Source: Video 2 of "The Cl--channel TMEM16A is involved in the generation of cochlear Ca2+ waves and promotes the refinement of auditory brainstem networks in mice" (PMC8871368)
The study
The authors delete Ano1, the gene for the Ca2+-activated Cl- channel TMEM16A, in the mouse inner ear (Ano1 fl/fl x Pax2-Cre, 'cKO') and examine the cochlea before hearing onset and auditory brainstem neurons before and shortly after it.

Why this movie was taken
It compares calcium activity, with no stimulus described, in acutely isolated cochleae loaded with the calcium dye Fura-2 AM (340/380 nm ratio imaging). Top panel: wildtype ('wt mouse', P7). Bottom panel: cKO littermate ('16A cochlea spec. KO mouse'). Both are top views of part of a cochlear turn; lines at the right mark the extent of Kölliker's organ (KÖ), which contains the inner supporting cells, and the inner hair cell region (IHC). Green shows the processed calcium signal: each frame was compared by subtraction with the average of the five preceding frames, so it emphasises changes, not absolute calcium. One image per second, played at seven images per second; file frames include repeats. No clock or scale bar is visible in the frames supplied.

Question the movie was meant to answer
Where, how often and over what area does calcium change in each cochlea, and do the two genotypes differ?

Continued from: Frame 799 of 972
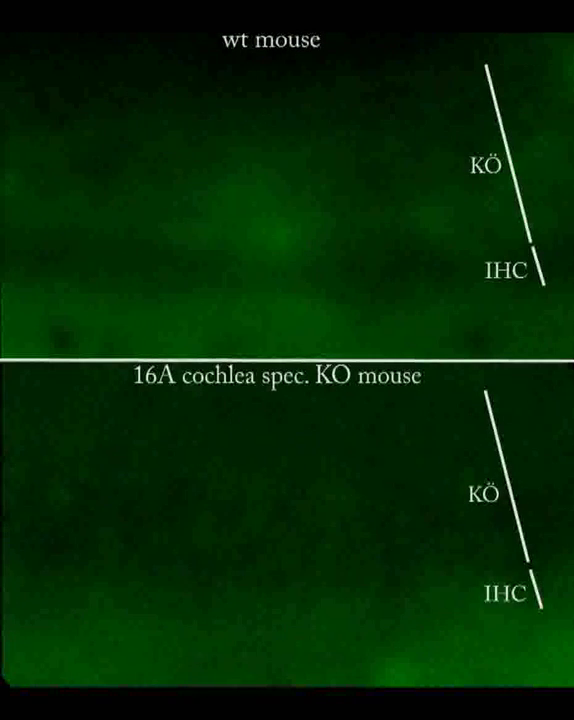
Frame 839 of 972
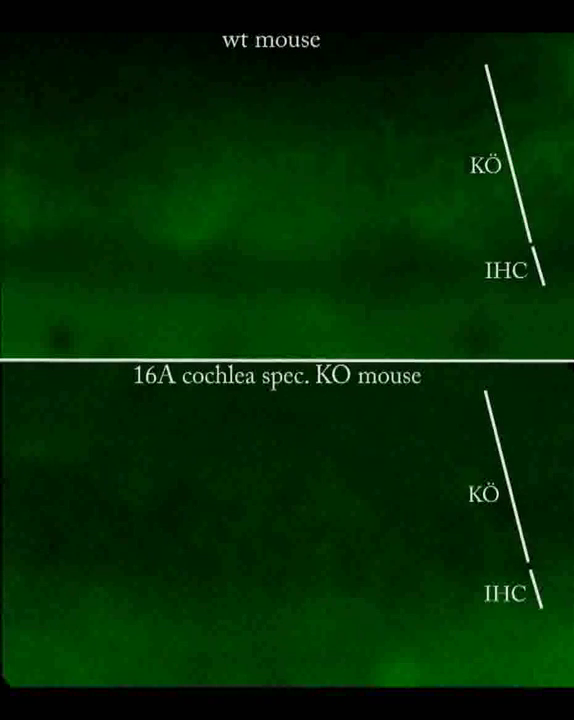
The wildtype supporting cells turn the local rise into a travelling calcium wave. From the midway site near the hair cell border, activity spreads deeper into Kölliker's organ and along the turn in both directions at similar rates. In about seven seconds the active region roughly doubles in width, to more than a third of the imaged stretch. One side carries a stronger, oblique front, while the cells where the rise began slowly weaken. Because this display favours new calcium rises, the front probably marks cells just reached by ATP, and the dim interior need not have cleared its Ca2+. This steady advance is the movie's clearest evidence for relay between neighbours, with little sign so far of the sudden filling seen in the second and fifth waves. At the very end, weak signal also joins it to the far end of the turn, perhaps from a separate start.

The hair cell row dims back and stays dark beside the passing front, so any visible response there was confined to the wave's start.

The knockout's supporting cells show no clear event.

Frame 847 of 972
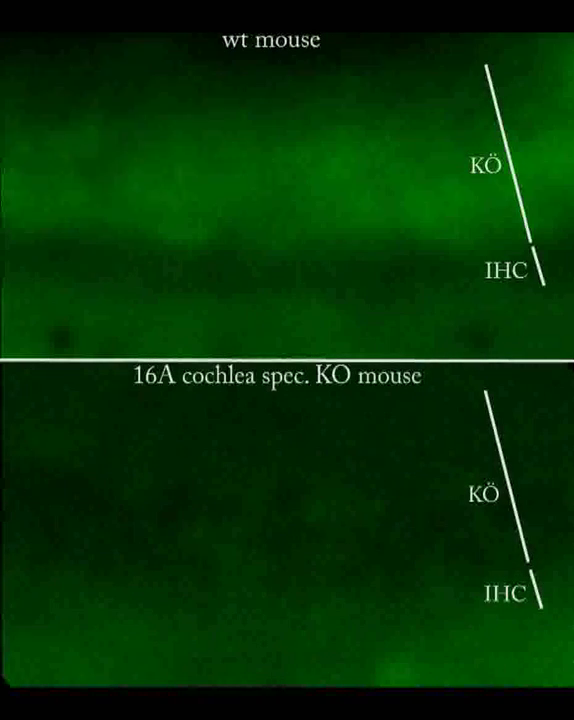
The wildtype supporting cells turn the seventh wave into a shared calcium rise along the whole imaged stretch of Kölliker's organ. Within about two seconds, the weakly active tissue toward the end away from the oblique front strengthens and becomes the most active part, while cells between it and the front fill in and the band deepens away from the hair cells. The advancing front alone cannot explain this, since it had needed about seven seconds to widen across a third of the stretch. A second start, an incoming wave or a faster signal between coupled cells probably joined it, with ATP strengthening release in cells already responding.

The hair cell row stays dark along a fairly sharp border and the tissue beyond does not brighten, which argues against a general brightness drift, though movement of shrinking supporting cells could still add signal. Any hair cell response to K+ is not visible at this stage.

The knockout's supporting cells show no clear event, leaving seven broad waves against none.

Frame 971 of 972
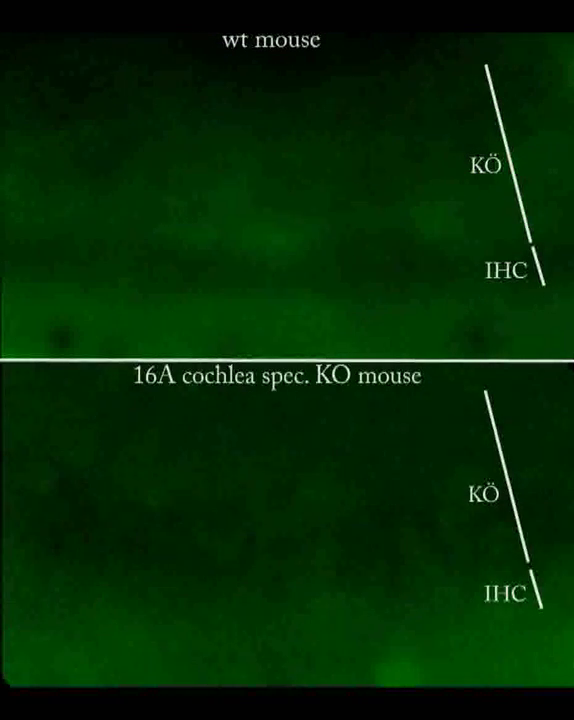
The wildtype supporting cells end their seventh wave and return to local activity. The band in Kölliker's organ dims along the whole imaged stretch within several recorded images. Two weak patches then remain near the hair cell border, one at the recurring midway site, which strengthens slightly by the end. They outlast the five-image average, so they probably reflect repeated small or slowly building rises, though standing background may contribute. The hair cell row stays dark.

The knockout's supporting cells produce a compact rise deep in Kölliker's organ toward one end, then a paired group nearer the middle as the first fades. ATP could link the two, but no front joins them; later patches are faint and vanish.

The movie ends with seven broad wildtype waves against none. Calcium release still starts without TMEM16A, so the main difference is recruitment. This fits feedback from the channel onto ATP signalling, perhaps through cell volume, but one cochlea per genotype and an untested mechanism leave that provisional.

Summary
Supporting cells of the prehearing Kölliker's organ release ATP. In other work, ATP acts through P2Y1 and IP3 to release stored Ca2+, which opens TMEM16A and drives salt and water efflux; the released K+ excites hair cells [PMC7015667]. The wildtype cochlea here produced seven broad calcium waves, peaking near frames 91, 221, 329, 443, 583, 711 and 855, separated by quiet. The fading signal at the start was the tail of an earlier event. Most waves began as patches at the hair cell border; the second, fifth and seventh, and the first patch of the sixth, showed signal in the hair cell row as early as, or before, Kölliker's organ. The waves then recruited the whole imaged stretch, partly by slow relay (clearest from about frame 803 to 839) and partly in sudden steps of about a second (frames 575–577). The knockout produced small, local rises, for example near frames 121, 361, 525, 597 and 909, and a few brief ones across the hair cell border (near 327, 451 and 725). None recruited distant neighbours. The picture renews about every five file frames, so one recorded second is probably about five frames.

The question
The movie answers partly. In both cochleae calcium changes mainly in Kölliker's organ, and at times in the hair cell row. The wildtype waves recur every 108–144 frames, roughly 22–29 seconds. At one common brightness threshold they cover essentially all of the imaged Kölliker's organ, while the knockout never exceeds about an eighth of it. Area and broad-wave frequency therefore differ clearly between these two samples. Whether small events start less often is unclear, because many barely exceed background and the knockout's signal is weaker overall. The companion volume movie likewise shows repeated shrinkage events along the wildtype turn and almost none in the knockout, so tissue movement could add to the wildtype signal. One cochlea each, possible differences in dye loading, and a display of change rather than absolute calcium prevent a general or mechanistic conclusion.

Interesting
First, the wildtype waves recur quite regularly, although their start sites change. Recovery of P2Y1 receptors or ER stores across the tissue may set the pace. I am confident of the spacing here, less of its cause. Longer recordings with timed ATP puffs between waves, and SERCA or P2Y1 blockers, would test recovery.

Second, the hair cell row behaves as a separate path. It can lead Kölliker's organ (frames 195 and 563), and after the band fills it can carry its own slower front toward the far end (near frames 217–257 and 723–741). K+ from an already active Kölliker's organ cannot explain the lead, and blur cannot explain the delay. The timing is fairly secure, the cells are not: hair cells and the supporting cells around them tend to be active together [PMC6262317]. Hair-cell-specific GCaMP with P2Y1 or Cav1.3 blockers would separate them.

Third, several waves fill the epithelium faster than ATP relay seems to allow, often with both ends before the middle. Multiple starts, incoming activity or tissue movement could explain this. So could a fast electrical route: in other work, a thin stripe of supporting cells by the hair cells carries Ca2+ at about 70 µm per second in rat, and this fast signal is lost in mice without Ano1 [PMC13402436]. If that applies here, TMEM16A would aid spread by depolarizing cells, not only through volume. My confidence is low, since these fillings are broad bands, not thin stripes. Faster imaging with a scale, a calcium-insensitive marker and T-type channel blockers would distinguish them.

